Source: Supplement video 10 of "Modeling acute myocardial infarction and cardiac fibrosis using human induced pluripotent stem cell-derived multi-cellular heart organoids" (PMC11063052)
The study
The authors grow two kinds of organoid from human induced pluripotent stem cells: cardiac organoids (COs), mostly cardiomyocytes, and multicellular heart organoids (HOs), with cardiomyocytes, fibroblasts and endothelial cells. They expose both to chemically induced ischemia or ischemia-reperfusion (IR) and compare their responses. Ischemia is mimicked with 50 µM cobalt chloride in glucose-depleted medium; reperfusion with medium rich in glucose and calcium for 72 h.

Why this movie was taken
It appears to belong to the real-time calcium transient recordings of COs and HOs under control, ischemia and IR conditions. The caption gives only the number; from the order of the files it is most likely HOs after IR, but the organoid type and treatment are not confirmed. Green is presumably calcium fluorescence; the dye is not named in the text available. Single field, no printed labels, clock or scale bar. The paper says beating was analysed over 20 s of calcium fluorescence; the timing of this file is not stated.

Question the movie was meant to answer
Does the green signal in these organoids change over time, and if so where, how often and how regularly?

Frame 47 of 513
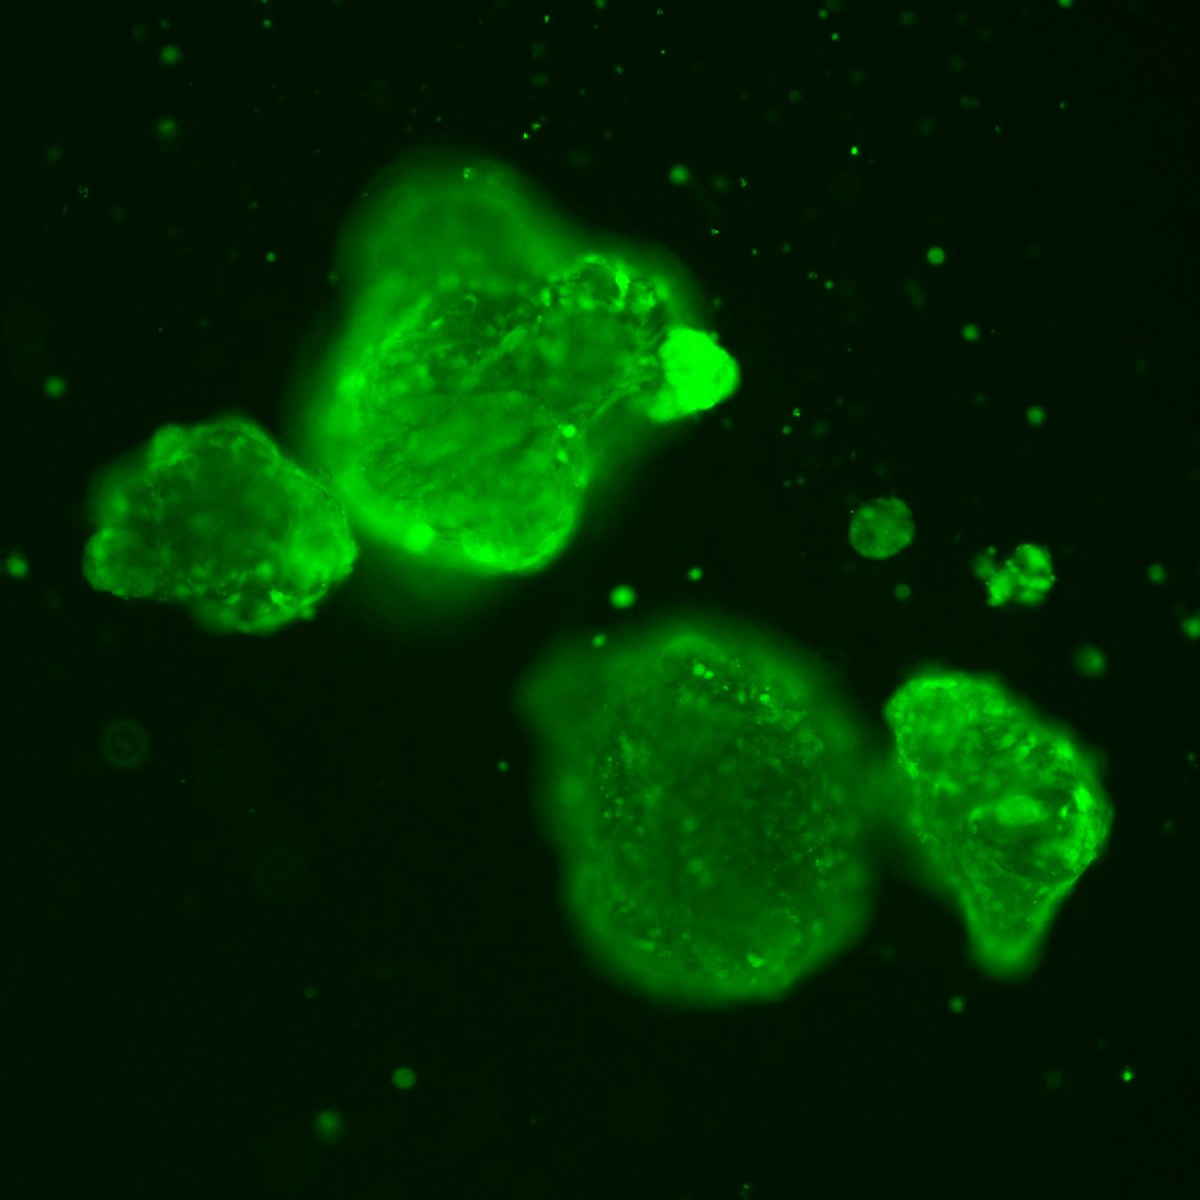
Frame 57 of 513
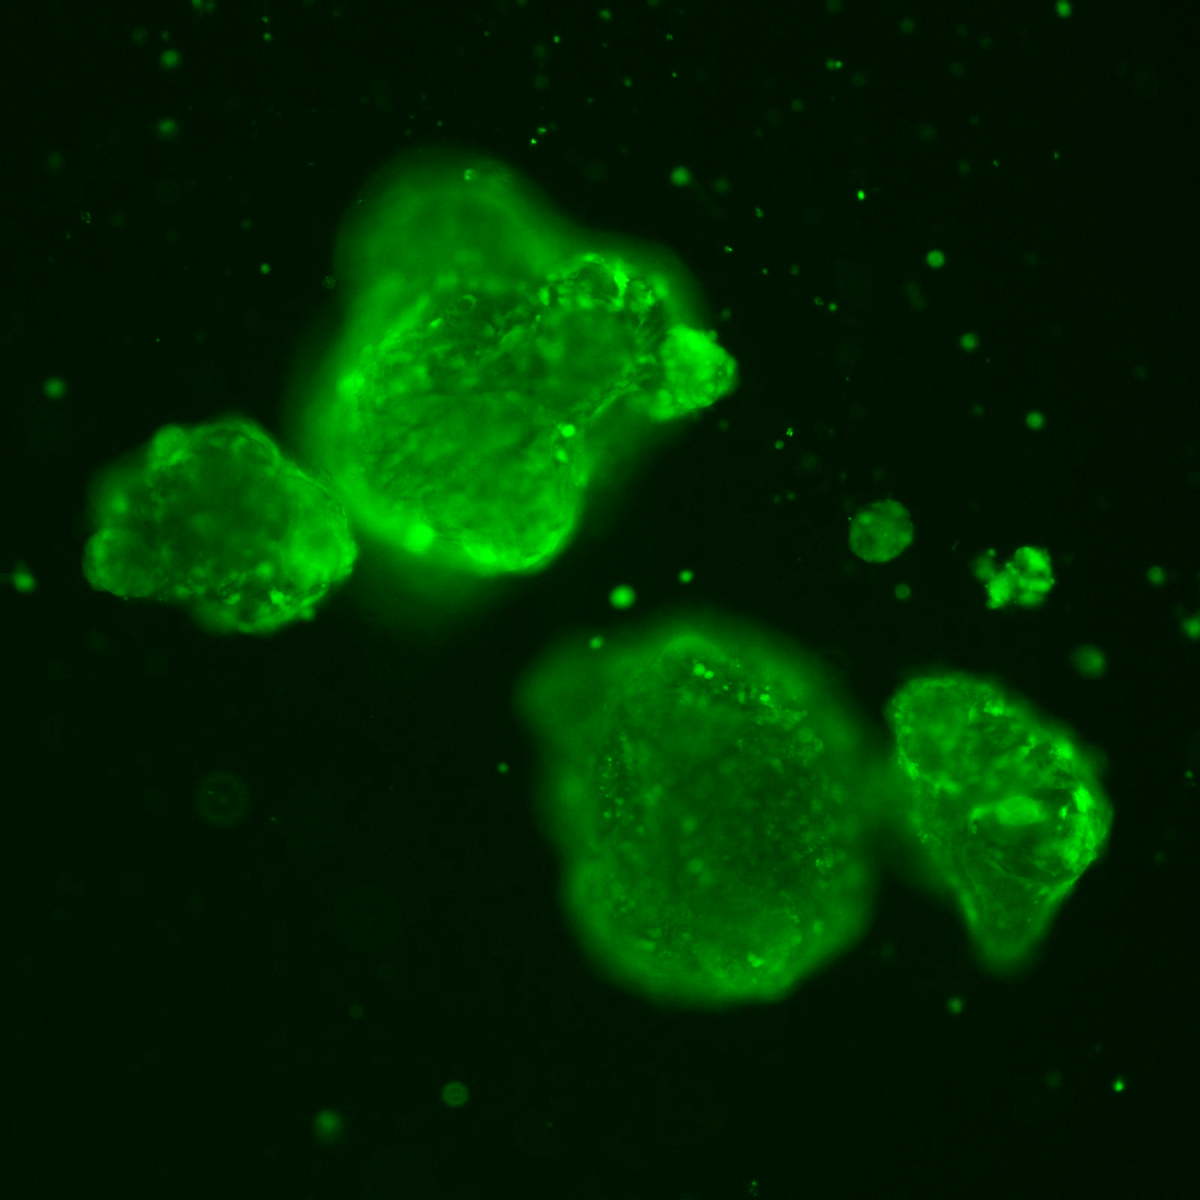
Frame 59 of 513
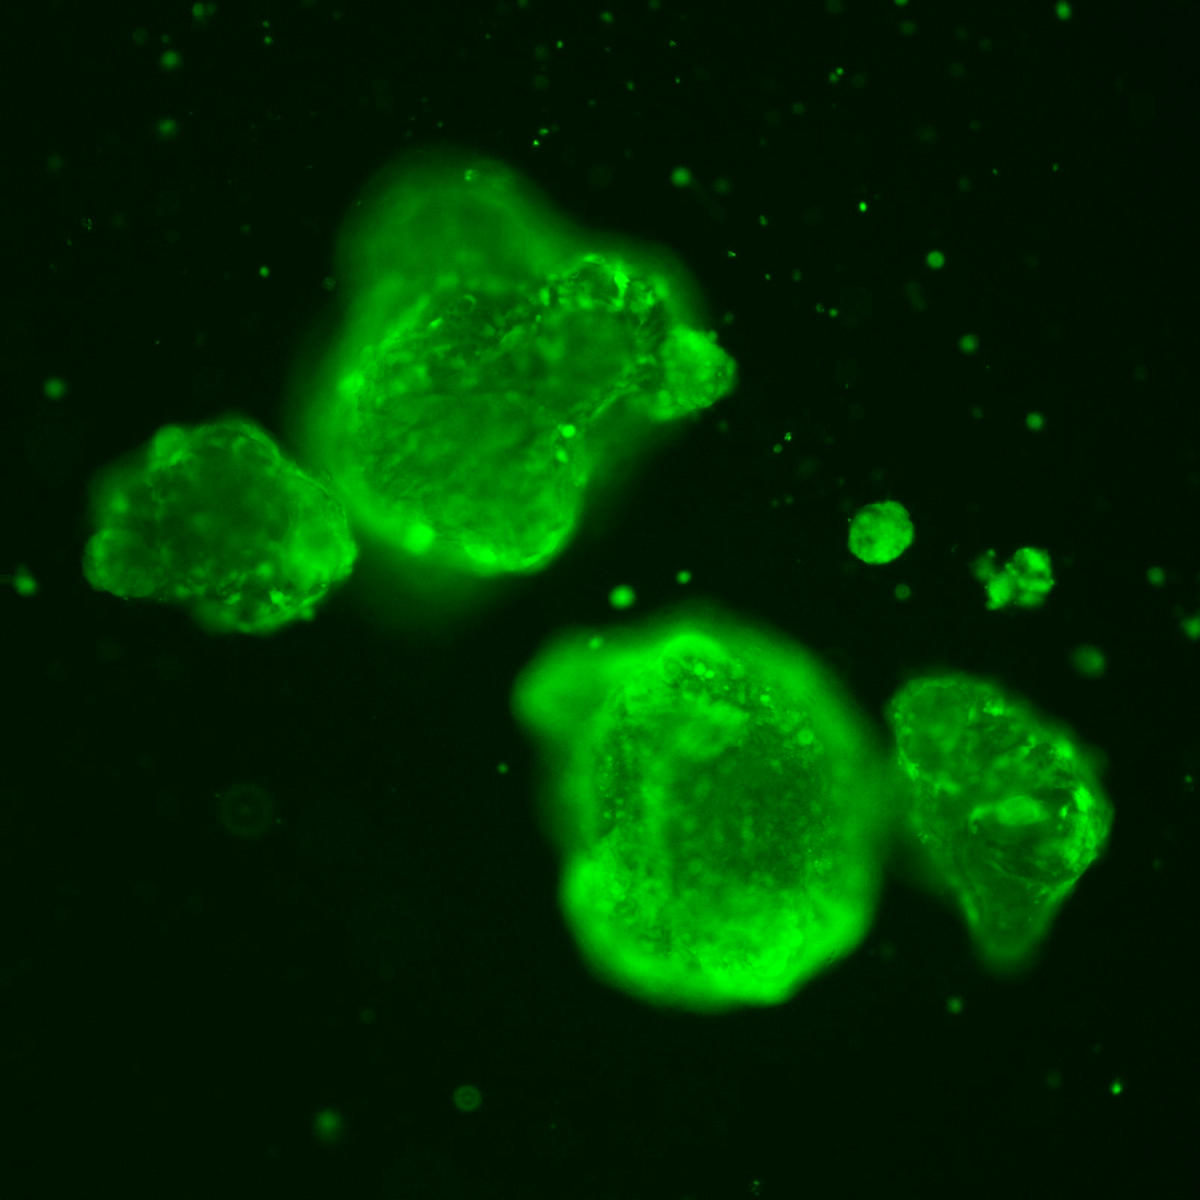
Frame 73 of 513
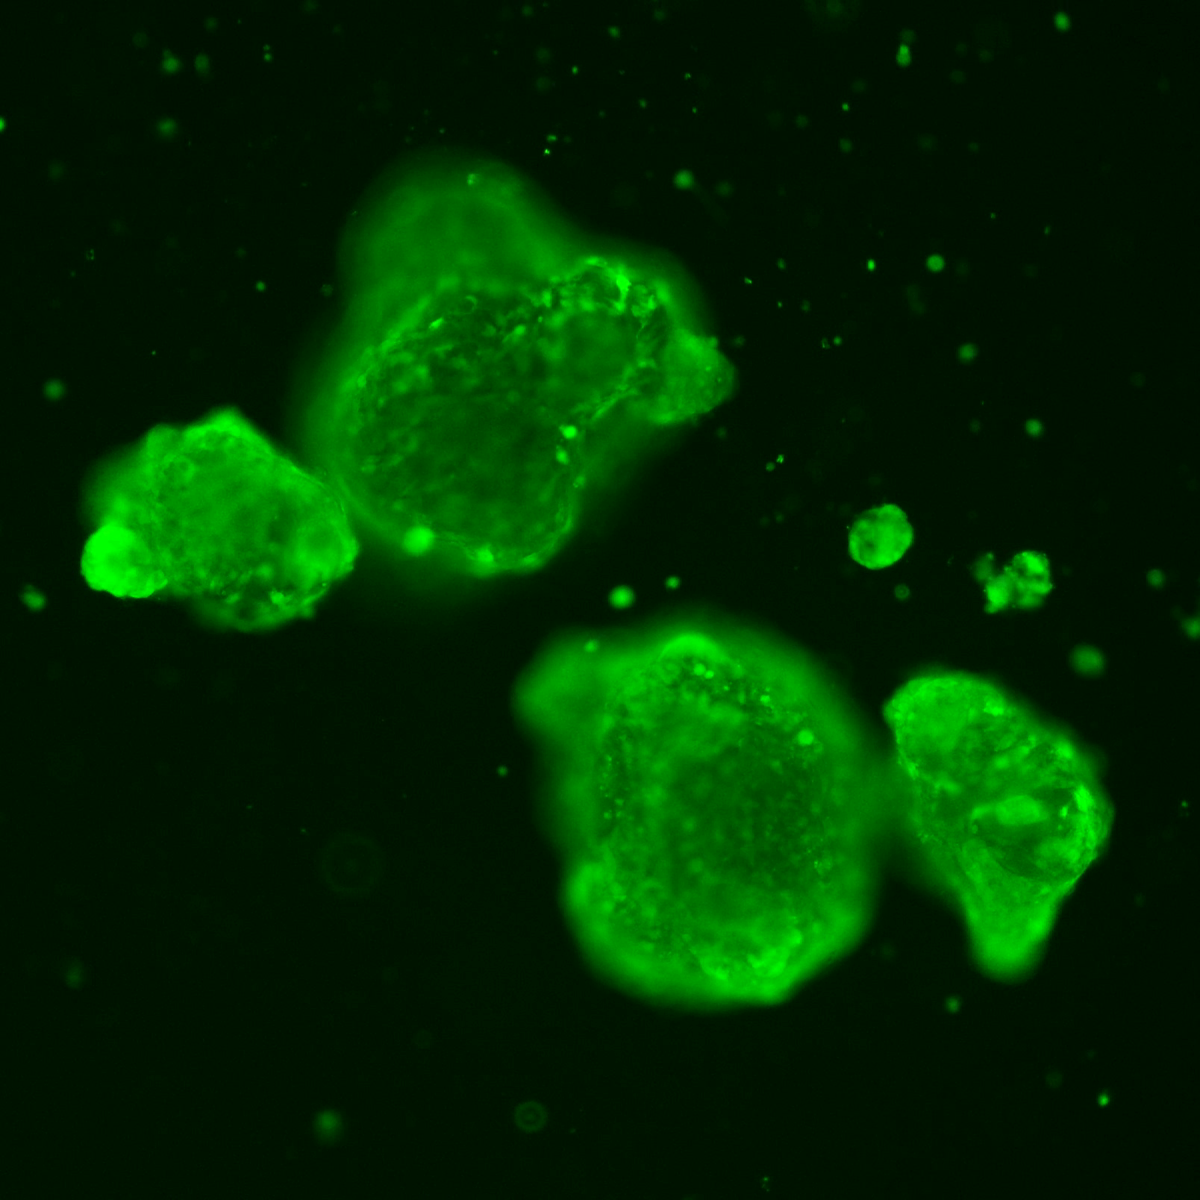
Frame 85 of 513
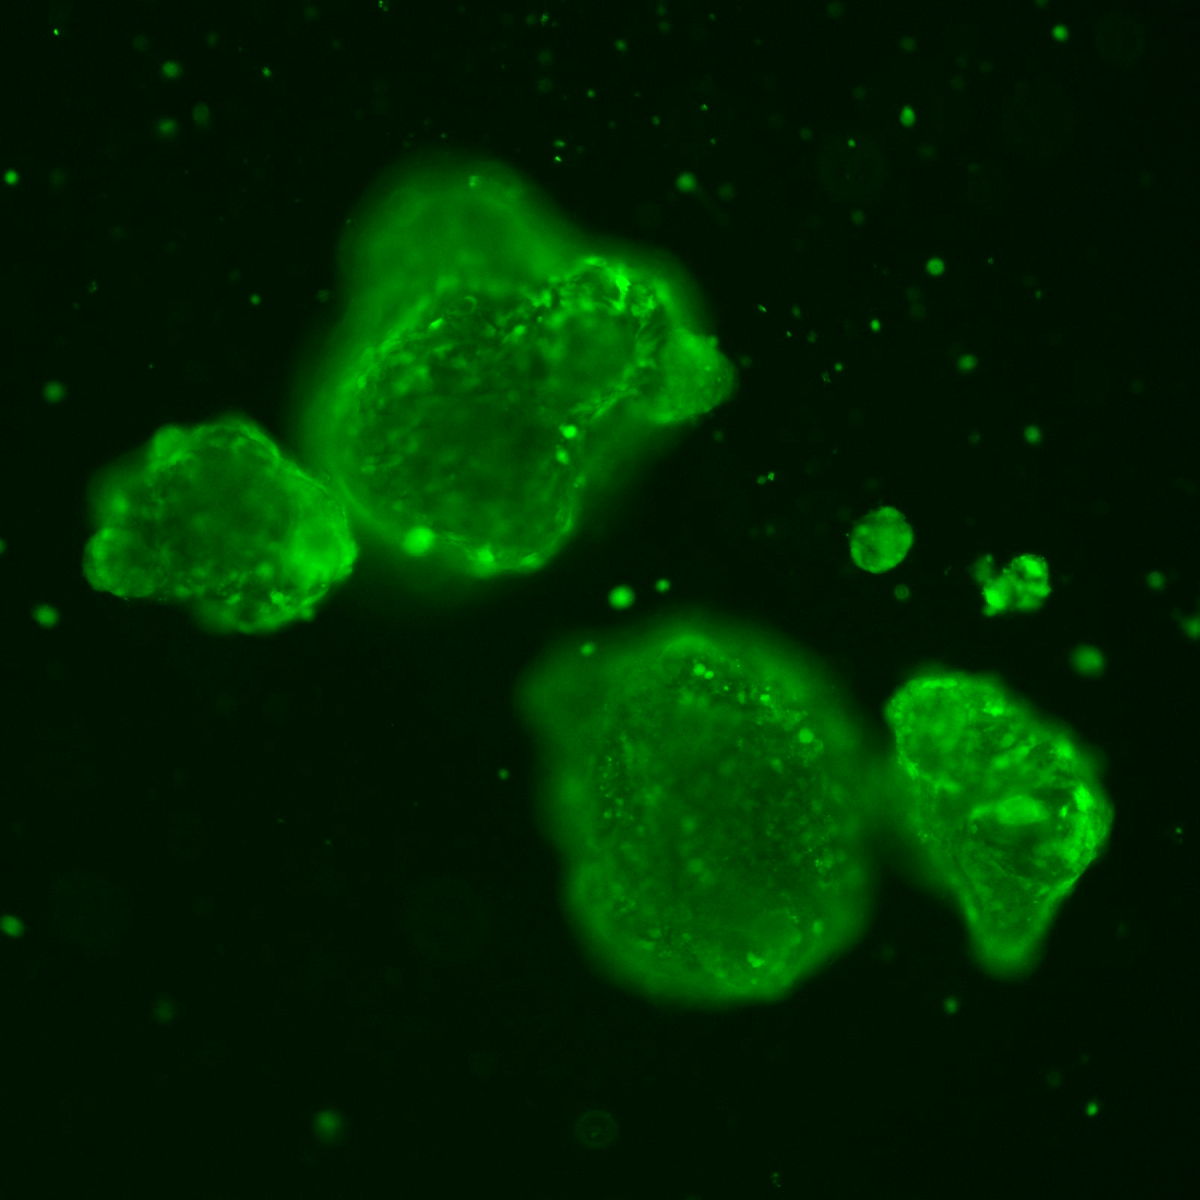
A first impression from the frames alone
A small lobe fires before the body and also recovers first. Seen in frames: the lobe is bright while the body has barely changed or is only partly risen at 44, 136, 223, 311 and 397. At 477 the order is unresolved. The lobe also clears first (47-57, by 333, by 408, by 494). Every seen lobe beat is followed by a body beat. Inference: a distinct pacemaker-like domain drives a larger working domain across a narrow junction with a short delay. A head start of a few frames seems too small to explain the whole difference in clearance. Slower release in the body or out-of-focus light from thicker tissue could contribute.

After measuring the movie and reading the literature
Small lobe rises first and clears first
In one injured heart organoid, a small side lobe is further along in its calcium rise than the main body at six of six beats, clears sooner, and, unlike the body, creeps upward between beats, as a pacemaker might, though the movie is too slow to prove that it starts the beat.

What cannot be shown comes first: the lobe's head start is shorter than one image, so this movie cannot prove that the lobe is excited before the body. No voltage, marker or cutting data exist for this field.

The appearance itself is solid. Fig. S10 prints this field as heart organoids after ischemia-reperfusion. The file repeats images: about 167 distinct ones in 513 frames, about 0.1 s apart if it lasts 20 s. In six of six beats the lobe is further along in the first new image, for example 0.59 against 0.09 in mid body at frame 136; each lobe beat is paired with a body beat. The last beat is nearly complete in both.

A true delay fits these numbers better than a slower exponential rise, but simultaneous onset with a sigmoid body rise fits better still. My earlier argument for a delay is therefore withdrawn.

Recovery differs clearly. The lobe falls to half in about 12 frames, the body in 19-21, in four cleanly sampled beats, with the same direction in all six, and a sharp step at the lobe edge. A lead below three frames cannot produce that gap, so the lobe has a shorter transient of its own.

The best hint of pacemaking is new. Between beats the lobe climbs in six of six intervals while neck and body fall, even with the last two images left out. The rise maps to the lobe alone, and registration finds no meaningful movement. Late diastolic calcium release is known from single sinoatrial cells (abstracts).

Measurements against a simple pacemaker story: the body shows no gradient from the neck; the last-moment foot is also diffuse in another organoid; the left organoid's tip leads in the three beats caught part-way but recovers later, and its slow rise is inconsistent. Controls neither support nor refute, because they are still decaying at the next beat. No injury effect can be claimed from one field.

I put a leading, pacemaker-like lobe at about 55%; simultaneous excitation, a hidden driver and altered calcium handling remain. The source paper gives whole-organoid measures, subtype staining and MEA activity, but no regional timing in what I read and viewed. Nearest known is the fused cardioid in which atrial tissue comes to pace (a highlight article). Left as new is a spontaneous lobe in one organoid with its own rise between beats. Fast voltage-calcium imaging and removal of the lobe would decide.

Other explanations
(1) Simultaneous excitation, with a slower or delayed-looking sigmoid calcium rise in thick body tissue (about 20%). For: best fit of the five resolved beats; lead under one image. Against: needs a body upstroke of quite different shape (power about 4-5) from the lobe's; does not explain the rise between beats.
(2) Hidden common driver out of the focal plane (about 12%). For: single plane, no gradient from the neck. Against: the rise between beats is in the lobe itself.
(3) Altered calcium handling in the lobe (leak, load, injury) gives the rise and short transient without pacemaking (about 10%). Not excluded; no drug or marker.
(4) Motion, focus, bleaching, clipping, repeated frames, or scatter as the whole account (about 3%). Against: shift at most 0.2 px and area change at most 2%; bleaching goes the other way; clipping would lengthen the lobe transient, and pixels at 255 are at most 0.02%; repeats affect all regions alike; three body regions agree on slow recovery and the boundary is sharp.

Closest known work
Nearest: PMC11035500 (opened), a highlight of the multi-chamber cardioid paper (primary paper not opened). Same: in fused cardioids atrial tissue comes to dominate pacing, and LV parts have longer calcium transients than atrial ones. Differs: designed, fused chambers. Left as new: a spontaneous protruding lobe in one IR-treated organoid, with a rise between beats seen at tissue scale with an ordinary calcium dye.
PMC6864514 (opened): TBX18 pacemaker spheroids drive rat myocyte sheets when contact is limited. Same: small source, restricted contact. Differs: engineered rat cells.
PMC5644063 (opened): hiPSC pacemaker clusters with spontaneous calcium transients pace rat myocytes. Differs: isolated clusters in co-culture.
PMC5612473 and PMC3695077 (abstracts only): diastolic local calcium releases precede the beat in single sinoatrial cells. Differs: single cells.

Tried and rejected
Delay proved by pooling beats: my first fit compared only exponential shapes; with a sigmoid body, simultaneous onset fits better, so this claim is withdrawn. Wave spreading from the neck: not found. Absence of the rise in controls: first read from a check as a negative, now called untestable, because controls are still decaying (whole-organoid slopes mostly -2 to -9 per 10 frames) and single blocks can reach +2.19 through noise or edges. Left tip rise as a full repeat: excluding the last two images, its slope is positive in only 6 of 12 beats, with two windows spoiled by freezes; it exceeds the core in 8 of 12. Pre-beat foot as a specific sign: weakened, since it is also diffuse in the second large organoid. Lobe-first recovery as a rule: contradicted by the left tip. Box-sum test for lobe movement: rise falls from 4-8% to 1-3% and to about 0 as the box grows; this could be dilution by declining body and background and does not settle movement; registration does better. Fixed-window slopes for other organoids span beats and are invalid. The automatic map merged the main-movie organoids and is not used. Treatment effect: not claimed, one IR field.

